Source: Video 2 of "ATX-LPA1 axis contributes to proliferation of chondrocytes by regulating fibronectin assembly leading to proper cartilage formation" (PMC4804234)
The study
Lysophosphatidic acid (LPA) is a lipid signal made outside cells by the secreted enzyme ATX and sensed by six receptors, including LPA1. The authors disturb ATX or LPA1 in zebrafish and mice and study cartilage and its cells, the chondrocytes.

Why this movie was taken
It is one of four time-lapse movies of primary chondrocytes isolated from the rib cages of newborn mice. This one shows LPA1 -/- (knockout) cells in medium with 10% fetal calf serum, which itself supplies ATX and its substrate; no drug is added. The companion movies show LPA1 +/- control cells, untreated or with an LPA1 antagonist or an ATX inhibitor. Cells were plated in 12-well plates and cultured for 2 days before filming. Single-panel phase contrast, 20x objective, no fluorescent marker. The recording covers 48 h, reduced to 1.5 frames per hour (one every 40 min). No clock or scale bar is visible in the first and last frames.

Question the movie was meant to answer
How do chondrocytes without LPA1 behave over two days in culture, in their division, size, shape and survival?

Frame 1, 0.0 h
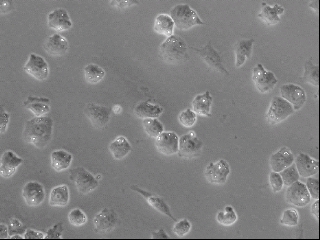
These are chondrocytes, the cells that build cartilage, taken from newborn mouse ribs and now living on plastic instead of inside their matrix. In growth cartilage, chondrocytes normally divide, secrete collagen and proteoglycan, and then enlarge. Each step depends on integrin adhesion to the matrix and on an actin cortex that can be remodelled for spreading and cytokinesis. Serum supplies ATX and its substrate, so LPA should be present in the medium. In other cells LPA1 relays LPA through G proteins to Rho-driven contractility, adhesion and proliferation. These cells lack LPA1, though other LPA receptors may still respond, so the movie tests what this one receptor contributes to division, size, shape and survival.

Two days after plating, the cells are attached but sparse and only modestly spread. Most are compact, rounded or polygonal, as is typical of chondrocytes, and their bright halos indicate thick cell bodies. A few are flatter and darker, and a couple are spindle-shaped, either dedifferentiating chondrocytes or contaminating fibroblasts. Some have ruffled or knobbly edges, suggesting active cortical actin. Small groups press together along straight borders; they may be daughters that stayed together or cells that met after plating. Bright granules are probably vesicles or lipid droplets. No cell is unmistakably dividing, and one still frame cannot show the rate of division or death.

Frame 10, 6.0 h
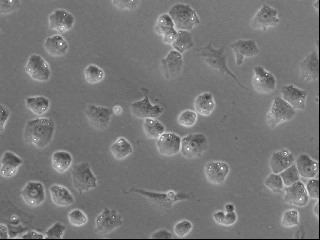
A knockout cell very probably divided within the first 40 minutes. In the upper cluster, one large flat cell at 0 h is two small, denser, rounded bodies by 0.7 h with a bright cleft between them. The upper body keeps most of the bright granules; both flatten again by about 2.7 h and are still separate at 6.0 h. Splitting and then respreading fit mitosis better than two overlapping cells pulling apart, although no furrow or rounded parent was caught. If so, LPA1 is not strictly needed to finish a division.

Most other cells are alive and remodelling their edges but stay anchored. Several knobbly cells settle into smoother outlines while another spreads flatter, so cortical actin and adhesion still turn over without LPA1. The few elongated cells change most. One puts out several processes and draws out a long tail; the other swings to a new axis and broadens. Rac-driven protrusion therefore probably persists, though this says nothing yet about how strong Rho contractility is.

The bright cell beside the new pair has a blebbed surface at 0.7 to 1.3 h and is two-lobed from about 2.7 h. The notched round cell becomes three-lobed early on, with one small dark lobe, and stays so for hours. Persistent blebbing, faulty cytokinesis or early death could explain either shape.

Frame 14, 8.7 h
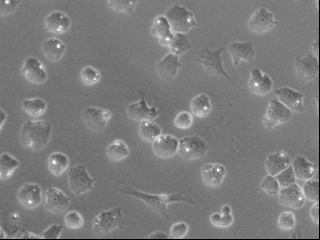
The knockout chondrocytes go on spreading one at a time rather than as a population. The clearest case is a smooth, oval cell in the lower-left group: over about two hours it flattens, loses much of its bright rim and puts out small pointed protrusions. It is probably forming new integrin adhesions while actin pushes its edge outward, so this step can proceed without LPA1. Most neighbours stay compact, and the cell groups keep their straight borders. The elongated cell lengthens its right arm and sends out a third process below, while the tailed cell keeps its long tail, perhaps because its rear releases slowly.

A small, round, refractile body closes in on a flat cell and by the end overlaps its edge. It may be a dead cell or fragment being pulled in, but engulfment is not shown. The three-lobed cell persists, its dark lobe now paler, so its fate remains open. No division is evident. Slight defocus at the end makes fine granule changes unreliable.

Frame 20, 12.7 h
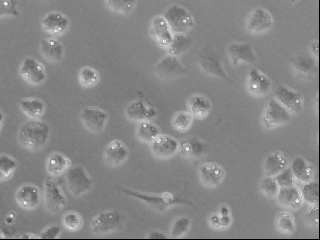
The knockout chondrocytes are pulling in protrusions as well as making them, so contractility or adhesion release still works to some degree without LPA1, perhaps through other LPA receptors or serum signals. The spindle-shaped cell withdraws its lower process within about two hours and becomes bipolar. In the lower-left group, the cell that flattened earlier goes on reshaping and becomes a tall, thin wedge, mostly between 10 and 12 h, while its flat, five-sided neighbour loses most of its pointed corners. A rounded cell at the bottom edge becomes a darker, longer oval, another cell spreading on its own schedule.

The refractile body next to the flat cell was probably not being engulfed: it leaves the cell's edge, a similar body appears just beside the cell at 10 h, and then it is gone. Loose debris or a detached dead cell fits better. The three-lobed cell neither separates nor rejoins, and no division is evident. Focus drift makes the changes in granules, thin corners and the darkness of its lobes unreliable.

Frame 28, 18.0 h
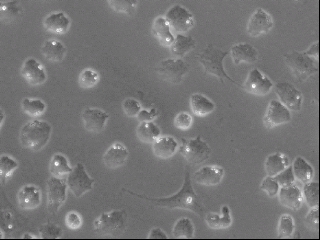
A second knockout cell has probably divided, this one in the central chain. The knobbly upper cell is single at 13.3 h; by 14.0 h it is a rounded body with a bright halo touching a smaller body that keeps the dark knob. The halo fades by 15.3 h, the rounded half flattens into a smooth cell by about 17 h, and both are still there at 18.0 h. A split within 40 minutes, little change in total area and respreading fit mitosis with brief rounding. No furrow was caught, so fragmentation or separation of two overlapping cells remains a weaker alternative.

The spindle-shaped cell shows that adhesion and tension can still work together without LPA1. From about 13 h it extends a new upward process, faint at first and clear by 17 to 18 h, while keeping its long tail, and so becomes triangular. Its edge curves inward between the tips, as does that of the tailed cell around its neighbour. Such arcs usually form where actomyosin pulls on an edge pinned by adhesions, so contractility probably persists through other inputs to Rho.

The three-lobed cell's lower lobes look joined at 18.0 h, but focus shifts then, so whether they are separate remains open.

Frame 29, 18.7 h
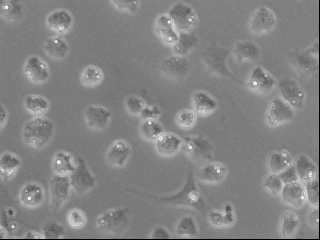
The knockout chondrocytes hold their arrangement over these 40 minutes, with no mitotic rounding, new daughter pair or clear death, so loss of LPA1 has not made them detach or round up quickly. The spindle-shaped cell keeps its upward process, long tail and inward-curving edge, which suggests its adhesions are still resisting tension. The clustered cells also keep their straight shared borders. The focal plane has moved back, so the fading of the thinnest cells and the smoother outlines of others should not be read as retraction.

One local change may be real: in the lower-left group, the upper cell's edge becomes notched where it meets its wedge-shaped neighbour, probably through local protrusion and withdrawal at the contact.

The three-lobed cell again shows a cleft between its lower lobes. Their joined look at 18.0 h therefore depended on focus and does not show that they were never separate cells; blebbing, failed division and early death all remain possible.

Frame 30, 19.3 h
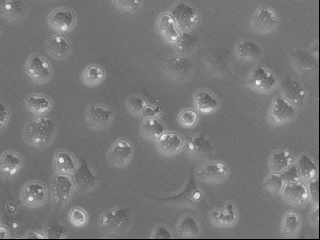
The knockout chondrocytes stay attached and keep their arrangement for another 40 minutes, with no mitotic rounding, new daughter pair or clear death. Focus has shifted across the whole field, so wider halos, doubled borders and larger bright granules do not show that the cells swelled or rounded up. The granules keep their places inside the cells, often grouped to one side, so they are real inclusions, probably lipid droplets or large vesicles, rather than loose debris.

The spindle-shaped cell still has its inward-curving edge between upward process and tail, fainter only with the focus, so its adhesions appear to be holding. The right-hand cluster keeps its straight contacts.

The notch I called possibly real at 18.7 h is gone: that lower-left cell is now smooth and rounded. It was either a brief edge fluctuation or a focus effect, not lasting remodelling. The three-lobed cell's lower lobes look joined again, as at 18.0 h, so its structure remains unresolved.

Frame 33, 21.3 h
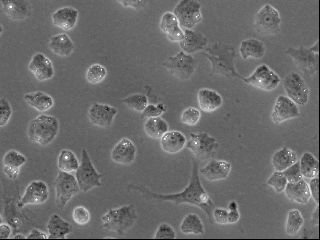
The knockout chondrocytes are firmly attached and more spread than they recently looked. As focus returns to the culture surface, many show angular corners, thin margins and short points, so most of this apparent change is not new spreading. The large granules shrink to small dots, so defocus had exaggerated their size. Some cells show a nucleus with a dark nucleolus, which indicates interphase, and no mitotic rounding is evident.

A few changes outlast the refocusing. The oval cell in the left-hand column has a pointed process by 20.7 h, and the upper cell of the central chain draws out a tip that lengthens through 21.3 h. Both probably reflect local actin-driven protrusion held by new adhesions, which therefore does not require LPA1.

The three-lobed cell again has a clear cleft, so its joined look at 18.0 and 19.3 h was probably defocus; incomplete division and fragmentation remain possible. A left-edge cell now also appears two-part, but focus may simply have revealed an existing boundary.

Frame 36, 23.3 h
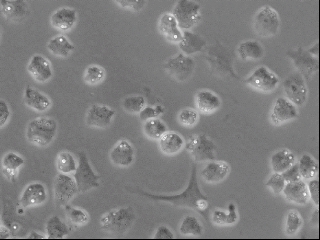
A poorly attached knockout chondrocyte gains adhesion, so spreading can begin late without LPA1. The small refractile cell below the lower-left group flattens into an oval by 22.7 h, then extends a process toward that group by 23.3 h. It was therefore a living cell rather than debris, probably forming new integrin adhesions while actin pushed its edge outward.

Elsewhere protrusions are short-lived. The two tips I called adhesion-held at 21.3 h were largely withdrawn by 22.0 h, so their adhesions were weak or transient; the left-column cell has since pushed out a new point upward. A nearby pointed cell retracts its tail from a small dark body, perhaps debris or a fragment left behind.

The large round cell in the left-hand column shows a dark band across its middle at 23.3 h, with its granules toward opposite sides. Chromosomes aligned on a spindle can look like this, but the cell does not contract or brighten as a rounding cell would, and focus is drifting, so the band is not good evidence of mitosis. No division or clear death is evident.

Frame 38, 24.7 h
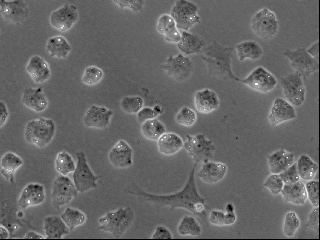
The knockout chondrocytes pull protrusions back as readily as they make them. The newly spread cell below the lower-left group still reaches that group at 24.0 h, then withdraws its process by 24.7 h and becomes a broader, angular cell lying against its bottom-edge neighbour. Adhesion release and probably actomyosin contraction thus accompany spreading without LPA1, presumably through other inputs to Rho.

The large round cell with the dark band is in interphase: the band fades by 24.0 h, and by 24.7 h the cell is undivided, with a round central nucleus and a dark nucleolus. The band was probably cytoplasm or a surface fold seen out of focus. Several other cells also show nucleoli, and no division is evident.

Returning focus explains most of the sharper points and thin margins elsewhere, including the flat tailed cell's apparent reappearance. The three-lobed cell's cleft is again clear, but its fate is unresolved.

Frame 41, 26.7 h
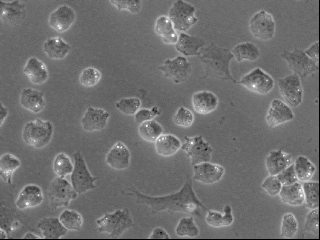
The knockout chondrocytes and the spindle-shaped cell keep exchanging old attachments for new ones. The spindle-shaped cell extends its short lower-right corner into a thin process that reaches the three-lobed cell by 26.0 h and remains there, while its upward process shortens and fades. Its inward-curving edge now runs between these tips, so tension probably persists without LPA1, although defocus exaggerates the fading.

Beside the upward process, the neighbouring oval chondrocyte broadens toward it and forms a squarer edge with a corner by 26.0 h, probably through local protrusion and new adhesion. The upper cell of the central chain sends out a point by 26.0 h and keeps it at 26.7 h. Spreading is not one-way: the recently attached cell below the lower-left group loses its angular corners by 25.3 h and stays rounder.

No division or clear death is evident. The three-lobed cell's cleft fades as focus drifts, so its structure remains unresolved.

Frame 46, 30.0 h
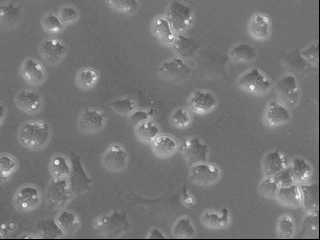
A knockout chondrocyte has divided, the clearest division so far. The single round cell at the top of the left-hand column at 26.7 h is replaced by 27.3 h by two smaller, rounded cells of roughly similar size, which stay touching through 30.0 h. Chromosome alignment and furrowing must have fallen between frames, but two halves that appear this fast and both persist fit cytokinesis far better than overlap or fragmentation. LPA1 is therefore not strictly required to complete division. In other cells the furrow's RhoA is switched on from within by Ect2, whose attachment to the plasma membrane in anaphase is what furrowing needs (PMC5177604), and this could explain it. So few events say nothing about rate or how often division fails.

At the upper right, a broad, flat chondrocyte becomes compact and bright between 29.3 and 30.0 h while its neighbours do not. It is rounding up, perhaps for mitosis, though contraction or early death is possible.

Focus is drifting, so some fading of the spindle-shaped cell and the smoother outlines elsewhere are not evidence of retraction.

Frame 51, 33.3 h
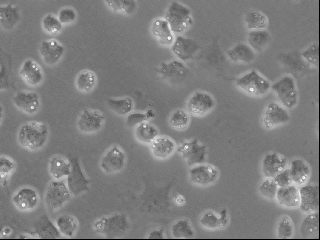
Another knockout chondrocyte has divided. The upper-right cell I saw rounding up at 30.0 h is two touching cells by 30.7 h, and both are still there at 33.3 h, so that rounding was mitotic rather than contraction or early death. Rounding and separation took about 80 minutes at most, so this cell's cortex could stiffen and furrow promptly without LPA1. In other cells Ect2 activates RhoA for both mitotic rounding and the later contractile ring (PMC3763371), which would not need LPA. From 31.3 h the daughters flatten and gain squarer edges along a shared border, as re-adhering cells do after mitosis. Most bright granules went to the upper daughter, probably because they were clustered on one side. The top-left daughter pair also persists, still rounded and touching. These divisions still give no rate compared with controls.

The spindle-shaped cell has lost its upward process by 31.3 h and its inward-curving edge by 33.3 h, becoming a broad, very thin sheet. It has probably released those anchors and spread by Rac-driven protrusion. No clear death is evident.

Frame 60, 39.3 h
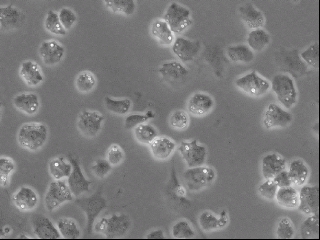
Two more knockout cells divide. The spindle-shaped cell, still a thin sheet at 34.0 h, has contracted by 34.7 h into a thick, bright spindle with a tip still anchored by a strand. By 35.3 h two thin cells lie in its place, and by 36.0 h they are clearly apart. This fits mitosis with incomplete rounding, then fast respreading, although no furrow was caught. The left daughter crawls to the lower-left group, leaving thin strands, probably retraction fibres; the right one elongates, with a refractile body on or against it. Adhesion, contraction and migration therefore all work here without LPA1, in what may be a fibroblast-like cell.

The polygonal chondrocyte beside the lower-left group rounds slightly at 38.0 h, with a dark bar across its middle that may be aligned chromosomes, and is two rounded, touching cells by 38.7 h. The lower daughter has begun to respread by 39.3 h, while the upper, which carries the bright granules, remains rounder. The top-left and upper-right daughter pairs persist and are more angular, so they survive and re-adhere. Most other chondrocytes do not divide, no clear death is seen, and the relative rate needs the controls.

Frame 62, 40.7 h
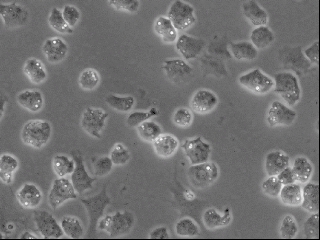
Another very thin knockout cell has probably divided. The faint sheet between the top-centre cluster and the right-hand trio draws into a denser, pointed cell by 40.0 h, and by 40.7 h two faint, flat patches lie in its place. This resembles the spindle-shaped cell's division, with brief contraction, little rounding and rapid respreading. No furrow was caught, so one sheet thinning in its middle or an overlapping neighbour remains possible.

The slower daughter of the latest chondrocyte pair has now re-adhered: the upper, granule-bearing cell gains points by 40.0 h and is flat by 40.7 h. The right daughter of the spindle-shaped cell flattens until barely visible, its upward process fading and the refractile body still on or against it. Post-mitotic spreading thus proceeds without LPA1.

A pointed chondrocyte near the centre gains tips with inward-curving edges between them, suggesting actomyosin tension against adhesions. Several neighbours show interphase nuclei, partly because focus improved, and no clear death is seen.

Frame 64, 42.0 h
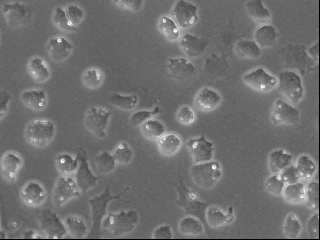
The thin, motile cells remain the most active, so fast actin-driven protrusion goes on without LPA1. The thin cell beside the lower-left group, probably the left daughter of the spindle-shaped cell, sends out a long branched arm toward open plastic, mostly after 41.3 h. Its edge curves inward between this arm and its older upward process, which suggests actomyosin tension against adhesions at both tips. The right daughter, nearly invisible at 40.7 h, is a denser, elongated cell by 42.0 h, so it has probably contracted after its broad post-mitotic spread. The refractile body stays on or against it.

The two pale patches I read as a probable division are still separate at 41.3 h. By 42.0 h the lower one is compact with small points, but the upper is barely visible, so division remains probable rather than proven.

Most chondrocytes hold their positions and straight contacts, with no new rounding or clear death. Focus drift explains the larger granules and faded nucleoli.

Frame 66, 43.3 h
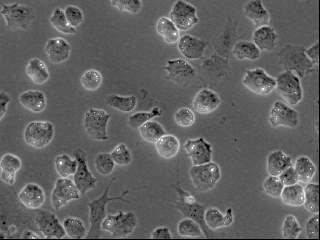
The two thin knockout cells near the top-centre cluster are now clearly separate, which strengthens the case that their parent sheet divided around 40 to 41 h. The upper one, almost lost at 42.0 h, is a long cell with pointed processes by 42.7 h, while the lower stays broad and flat. Their matching thinness fits daughters that have respread, though the furrow was never seen and returning focus accounts for some of the reappearance.

The spindle-shaped cell's probable daughters keep probing the plastic. The left one has a longer upward process by 42.7 h and holds both arms, with an inward-curving edge between them. The right one remains elongated, with a long upward strand and a tail passing between its neighbours. Protrusion and tension thus continue together without LPA1.

Most chondrocytes stay in place, many with visible nucleoli, so they are in interphase; none rounds up or clearly dies. Focus explains most of their sharper edges. The three-lobed cell has lasted well over 30 h, making rapid apoptosis unlikely.

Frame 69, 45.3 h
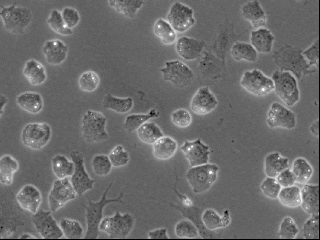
The knockout chondrocytes are still slowly gaining adhesion and edge tension late in the recording, so this remodelling does not need LPA1. The lower cell of the central pair turns from a rounded outline into a shield shape: it has a point at its base by 44.0 h, straighter sides by 44.7 h and a sharp upper corner by 45.3 h, while the straight contact with its spiky neighbour holds. Its nucleus stays round and central, so this is interphase spreading, probably actomyosin pulling edges straight between new adhesions. The rounded cell left of the lower-left group also extends a point to its lower neighbour by 44.7 h and keeps it.

The spindle-shaped cell's right daughter withdraws its upper body, leaving the refractile body on a thin strand above it. That looks like contraction with incomplete adhesion release. The left daughter keeps both arms.

No cell rounds up, divides or clearly dies. Fading of the thin pair near the top-centre cluster probably reflects focus.

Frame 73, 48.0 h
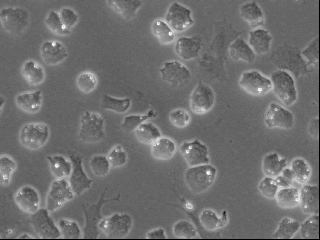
Another knockout chondrocyte divides, this time hemmed in by neighbours. The central cell of the right-hand cluster, single at 45.3 h, is two small, bright, rounded bodies by 46.0 h. By 46.7 h both are darker and more angular, and they remain separate to 48.0 h. Furrowing followed by flattening explains this best, probably driven by the cell's own Ect2–RhoA pathway. No furrow was caught, and because the bodies are small and irregular, fragmentation remains a weaker alternative. The surrounding cells keep their places.

The pear-shaped cell above the central pair pushes out a forked process by 46.0 h, which narrows and mostly withdraws by 48.0 h. A left-column oval cell and the upper cell of the lower-left group gain points late, so protrusion still turns over. Softer edges elsewhere, including the shield-shaped cell's, may be focus.

Over two days, cells without LPA1 mostly survived, spread modestly and sometimes divided. Whether they divided less often or less reliably needs the controls.

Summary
Serum supplies ATX and its substrate, so LPA is probably present, but these chondrocytes cannot sense it through LPA1. They must adhere, contract and divide using other LPA receptors, integrins and internal cell-cycle signals. Most stayed anchored and compact, remodelled their edges one cell at a time and kept straight contacts. A spindle-shaped, perhaps fibroblast-like cell held a tail and an inward-curving edge, suggesting that tension persisted.

Division was scattered through the recording. A cell in the upper cluster very probably divided by 0.7 h and one in the central chain probably by 14.0 h. Chondrocytes then split by 27.3, 30.7 and 38.7 h, and probably in the right-hand cluster by 46.0 h. The spindle-shaped cell divided around 34.7–36.0 h, and a thin sheet near the top centre probably did by 40.7 h. Daughters persisted, and most visibly respread. By 48 h most original cells remained attached and no death was clear. Focus drift exaggerated many changes in edges and granules.

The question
Partly answered. Chondrocytes without LPA1 survived, stayed mostly compact or modestly spread, remodelled their edges and divided occasionally, so LPA1 is not strictly required for survival, adhesion or division. The clearest divisions are at 27.3, 30.7 and 38.7 h. Comparing 0.0, 24.7 and 48.0 h shows that most cells persisted without dividing or obviously enlarging.

The companion movies suggest slower growth. By eye this field goes from about 53 to 60 cells, with about eight clear or probable divisions. The untreated LPA1 +/- field goes from about 36 to 60, with at least 12 divisions, and its cells look flatter and more angular by 48 h. The fields with LPA1 antagonist (about 26 to 43 cells) and ATX inhibitor (about 33 to 49) also gain more. This is one field per condition; the knockout field began densest and cells cross its edges, so lower division without LPA1 is a suggestion, not a result. Cell size was not measured reliably. Furrows mostly fell between frames and nuclear number is unknown, so failed cytokinesis could be missed.

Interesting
1. The three-lobed cell is cleft at 24.7 h but looks like one body with a dark-tipped arm at 40.7 and 48.0 h, and the bright cell in the upper cluster, blebbed at 0.7–1.3 h, stays two-lobed throughout. Failed cytokinesis is possible, with low confidence; stable blebs or touching cells are alternatives. In mouse cartilage, loss of the integrin-associated protein α-parvin raises chondrocyte binucleation (PMC10444880), so weak adhesion is a plausible route. Test with membrane and histone reporters filmed every few minutes.

2. Blocking LPA1 or ATX with a drug did not visibly flatten cell gain as much as the knockout field did. Lasting effects of gene loss, differences between cultures, incomplete drug action or crowding could explain this (low confidence). Test with EdU pulses and matched plating density across genotypes and drugs.

3. Compact chondrocytes' daughters stayed touching, the top-left pair for about 20 h, while the spindle-shaped cell's daughters separated. A compact pair in the LPA1 +/- movie also stayed together, from 8.7 to 48 h, so this is not peculiar to the knockout. The cause may be cell identity, cadherins or simply low motility. Test by staining for SOX9 and collagen II after filming, and by blocking cadherins.

